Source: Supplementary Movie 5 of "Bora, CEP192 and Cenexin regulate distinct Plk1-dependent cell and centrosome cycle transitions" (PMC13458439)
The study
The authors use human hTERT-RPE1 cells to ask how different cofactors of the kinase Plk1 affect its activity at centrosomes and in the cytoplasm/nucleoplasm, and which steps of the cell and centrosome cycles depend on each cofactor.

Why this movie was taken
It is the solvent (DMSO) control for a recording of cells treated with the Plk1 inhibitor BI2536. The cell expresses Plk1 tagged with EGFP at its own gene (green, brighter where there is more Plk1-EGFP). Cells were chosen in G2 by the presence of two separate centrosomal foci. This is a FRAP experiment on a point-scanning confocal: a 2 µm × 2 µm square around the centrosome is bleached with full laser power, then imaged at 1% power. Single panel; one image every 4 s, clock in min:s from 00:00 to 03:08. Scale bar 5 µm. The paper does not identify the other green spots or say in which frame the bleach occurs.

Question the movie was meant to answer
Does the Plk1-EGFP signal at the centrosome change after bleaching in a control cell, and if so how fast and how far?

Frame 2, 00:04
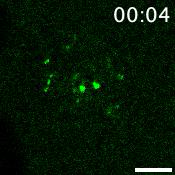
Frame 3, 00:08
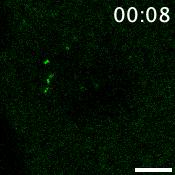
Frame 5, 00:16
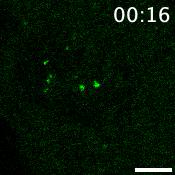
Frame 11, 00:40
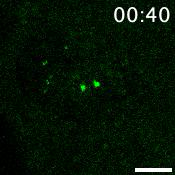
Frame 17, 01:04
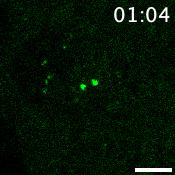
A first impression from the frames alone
Unbleached side spots lose about half their Plk1-EGFP within tens of seconds, then stop. The spots are still bright in the first bleached image and at 00:12, fall by about a fifth to a quarter by 00:16 and to about half by 00:40, then hold. Steady imaging bleaching would keep dimming them, and a direct hit would dim them at once. The delayed drop to nearly the same fraction as the surrounding diffuse signal suggests that bound Plk1 swaps within seconds with a partly bleached soluble pool. The movie thus contains an unplanned loss-of-fluorescence measurement of Plk1 residence at presumed kinetochores. Plk1 binding to kinetochores in G2 is established; their identity here is inference. In the BI2536 recording the side spots kept about 90% of their signal, which could mean slower release or a less depleted pool.

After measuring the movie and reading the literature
Nuclear Plk1 spots dim after centrosome bleaching
When a laser erased Plk1's glow at the centrosomes of one control cell it also drained glowing Plk1 from the surrounding nucleus, and five nuclear spots the laser had missed then faded by about 40% within some 30 seconds, most simply because their Plk1 was swapping with the partly darkened nuclear supply.

The cause cannot be proved here: there is no kinetochore marker, no unbleached control cell and one cell per condition. What follows separates what is seen from what is inferred.

Plk1-EGFP marks two centrosomes and several smaller spots in this G2 cell. The first reader saw side spots keep their light through the bleach and then lose about half. The pixels agree. Five missed spots stand at 0.93 and 1.01 in the first two images after the bleach, then fall with a half-time near 9 s to 0.57 and stop. Their width is constant. My first tracker proved to invent some signal at empty positions, so I repeated the measurement with paths and intensities from separate frames. The fall stands: 5 of 5 spots, to 0.60.

Averaging shows why. The dark hole at the centrosomes spreads within 10-20 s into an oval the size of a nucleus, with the side spots inside it. That region stays near 0.57 while cytoplasm in this cell stays near 0.9. The spots lag the diffuse signal and then match it, as expected if bound Plk1 swaps with a dimmed pool. Bleached spots do the reverse, rising in 7 of 7. Exchange is therefore the simplest reading, but it is inferred.

Of five other recordings, four show a net fall of missed spots: 5/5, 8/8, 8/12 and 11/15 spots. The BI2536 cell, bleached beside its spot-bearing area, shows none. Only the siControl cell matches in size and speed, and it weakens when spots are chosen by diffuse loss. Other results count against a simple rule. Spots settle below the diffuse level in two of six cells, half-times vary from 8 to 27 s, and spot and diffuse plateaus do not correlate significantly. The BI2536 cell cannot show whether the inhibitor slows release, because its nuclear pool was depleted less.

Bleached and missed spots may fail to converge, which would mean a slow Plk1 fraction. This holds under both groupings in only 2 of 4 testable cells, so I keep it as a lead.

The paper analyses centrosomes only. Fig. 2 shows side spots without identifying or plotting them, and the Methods describe no correction for a drained pool. Fig. S2, closest to this movie, was not available. Plk1 on kinetochores in G2 is established; I found no open measurement of its exchange there. This is a modest by-product: a known behaviour suggested at a new site.

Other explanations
1. Steady imaging bleaching: against, the M5 fall stops (late slope -0.004/min), cytoplasm is flat after the bleach, and M6 spots show no net fall over 48 frames; M6 laser and gain settings are not given per cell. 0.03. 
2. Direct or scattered bleach light: against in M5 (0.93 and 1.00 in the first two images). It may contribute in M2 (already 0.73 at frame 3) and M4 (0.73 at frame 4). 0.06. 
3. Spots leaving focus or the tracked path: radius unchanged in M5 and M1, and the M5 fall survives the cross-validated path. M1's late decline, 0.54 to 0.38 under the stricter path, may partly be this. 0.07 for M5. 
4. Selection of spots still bright at frames 3-4 (biases the fall): the same selection gives no net fall in M6, and in M5 choosing by diffuse loss picks five spots with the same result (0.97 to 0.58); in M1 it weakens the result. 0.02. 
5. Real loss of Plk1 from the spots: against, timed to the bleach. 0.02. 
6. BI2536 slows release in M6: cannot be tested, since the pool around those spots was depleted less than in M5 (diffuse 0.81-0.89 vs 0.57).

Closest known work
Nearest opened: PMC13458439 (source). Same: rapid exchange of endogenous Plk1-EGFP in G2 RPE1 cells. Different: measured at centrosomes only. Left as new: the same kind of exchange suggested at nuclear spots, read as loss of light in unbleached spots. 
PMC4462105 (opened): Plk1 on kinetochores in G2, and Plk1 function needs free diffusion between nucleus and cytoplasm; no photobleaching of kinetochores in the passages read. 
PMC9102930 (opened, review): Plk1 kinetochore receptors; no G2 exchange rate in the passages read; cites Kishi 2009 on Plk1 dynamics at the centrosome, not available to me (one guessed id failed). 
PMC4918322 (opened): RSF1 and Plk1 at mitotic kinetochores; no FRAP match. 
PMC2263035 and PMC3557157 (not opened): Plk1 self-priming at centromeres; general FLIP analysis. 
Photobleaching of Plk1 at mitotic kinetochores exists from memory; a lead, not tested.

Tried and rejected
Withdrawn from my first version: (a) that the gap between bleached and missed spots holds in all four movies; (b) that bleached spots clearly recover in M1; (c) that the non-exchanging part is a quarter to a third; (d) that cytoplasm stays near 0.9 in general, since in M6 a cytoplasm box is 0.76; (e) that the nucleus is not refilled: the far nucleus is flat at 0.57 in M5, but the bleached part creeps 0.63 to 0.68 in M5 and 0.55 to 0.64 in M1. 
Also rejected: a universal spot = diffuse rule (rho 0.71, p 0.11); an inhibitor effect on release; distance-only grouping, which fails in M1 (0.50 at frames 3-4); the driven-exchange fit in M4, which ran to its bound. In M1 bleached spots drift down late (-0.039/min, -0.062 to -0.022) and in M5 up (0.021/min), so plateaus are not perfectly flat. Compressed 8-bit video with unknown display scaling limits absolute fractions.

